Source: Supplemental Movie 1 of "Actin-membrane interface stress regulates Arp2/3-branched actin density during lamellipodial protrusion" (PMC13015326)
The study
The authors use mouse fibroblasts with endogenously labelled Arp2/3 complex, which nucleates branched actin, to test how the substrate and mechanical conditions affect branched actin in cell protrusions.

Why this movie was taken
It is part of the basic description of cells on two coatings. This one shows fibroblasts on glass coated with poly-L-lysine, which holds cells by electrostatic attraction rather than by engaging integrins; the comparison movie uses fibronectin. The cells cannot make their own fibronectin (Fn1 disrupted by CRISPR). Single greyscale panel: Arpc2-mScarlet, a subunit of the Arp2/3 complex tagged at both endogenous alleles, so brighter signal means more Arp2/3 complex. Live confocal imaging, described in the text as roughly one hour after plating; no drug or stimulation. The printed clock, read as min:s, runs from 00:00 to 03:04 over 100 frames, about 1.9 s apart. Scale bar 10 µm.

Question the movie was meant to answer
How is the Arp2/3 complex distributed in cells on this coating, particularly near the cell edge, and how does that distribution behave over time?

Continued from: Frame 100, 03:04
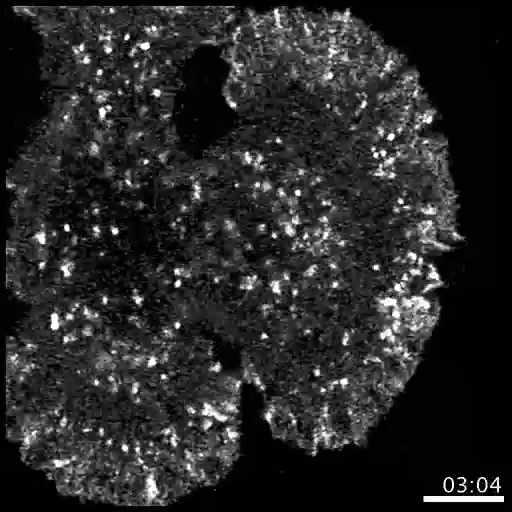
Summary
These fibroblasts build an Arp2/3-rich peripheral network that slides continuously rearward, at about 0.3 µm/s near the edge and 0.2 µm/s 6–9 µm in, while deeper puncta show no common drift. Much of the large lobe's outer margin gains only 2–4 µm in three minutes, so most of the assembly this flow implies is lost to slippage. Arpc2-mScarlet fills a mottled zone up to about 9 µm deep. Radial streaks lie along the flow, and compact puncta brighten at the inner border, travel inward and fade. Rows that seem stationary (lower lobe 00:40–00:59, upper sector 01:59–02:13) are kept up by new arrivals. Sectors vary out of phase. Local edge events ride on this flow: sustained advance of the lower outer sector (01:05–01:34), buckling and flattening (02:08–02:23), and a lobule that leaves the imaged plane from 02:45 and partly returns by 02:56, probably lifting and resettling. The upper cleft becomes enclosed by contact or overlap. Deeper puncta, probably vesicle-associated, form and disperse throughout.

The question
Arp2/3 is enriched broadly, nearly level from about 0.5 to 4 µm behind the margin and fading by about 9 µm, rather than in a thin line at the membrane. The pattern changes within seconds because the network flows through it. Brightness does not predict edge movement: across the large lobe it is almost uncorrelated with edge speed, so Arp2/3-poor advances (01:34, 02:32) and Arp2/3-rich retreats or folds (01:46, 02:13) are local cases, not a rule. The movie answers the descriptive question clearly. On cause it is partial: total Arpc2 cannot separate active branching from retained Arp2/3 or folding. In the companion fibronectin movie, Arp2/3 forms a bright rim about 1 µm wide, which fits a coating effect. However, a long companion poly-L-lysine movie shows a cell with thin rims for part of its spreading, so the pattern is not fixed by coating alone.

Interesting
1. Fast, continuous slippage could explain the deep zone: Arp2/3 engaged at the edge would be carried in before it dissociates. In another companion poly-L-lysine movie, WAVE1 sits in a narrow line at the edge with Arpc2 extending behind it, which supports this. I am confident of the flow, moderately of the explanation. Photobleaching or photoactivating Arpc2 and actin, with paxillin to report adhesion, would test it.

2. Puncta brighten at an inner border, then move on and fade. In the upper sector this border stays nearly in place while the edge advances. It could be where network compacts and disassembles, or where new branching or endocytosis begins. I am confident of the relay, unsure of its cause. Arpc2 with cofilin, myosin II and clathrin would separate these.

3. Arp2/3 concentrates at the hinges of a lobule that disappears and partly returns (02:45–03:04). Bending might stack network passively or recruit new branching. Lifting is likely; the cause of enrichment is uncertain. Fast volumetric imaging with a membrane marker, a WAVE reporter and Arpc2 photobleaching could distinguish them.

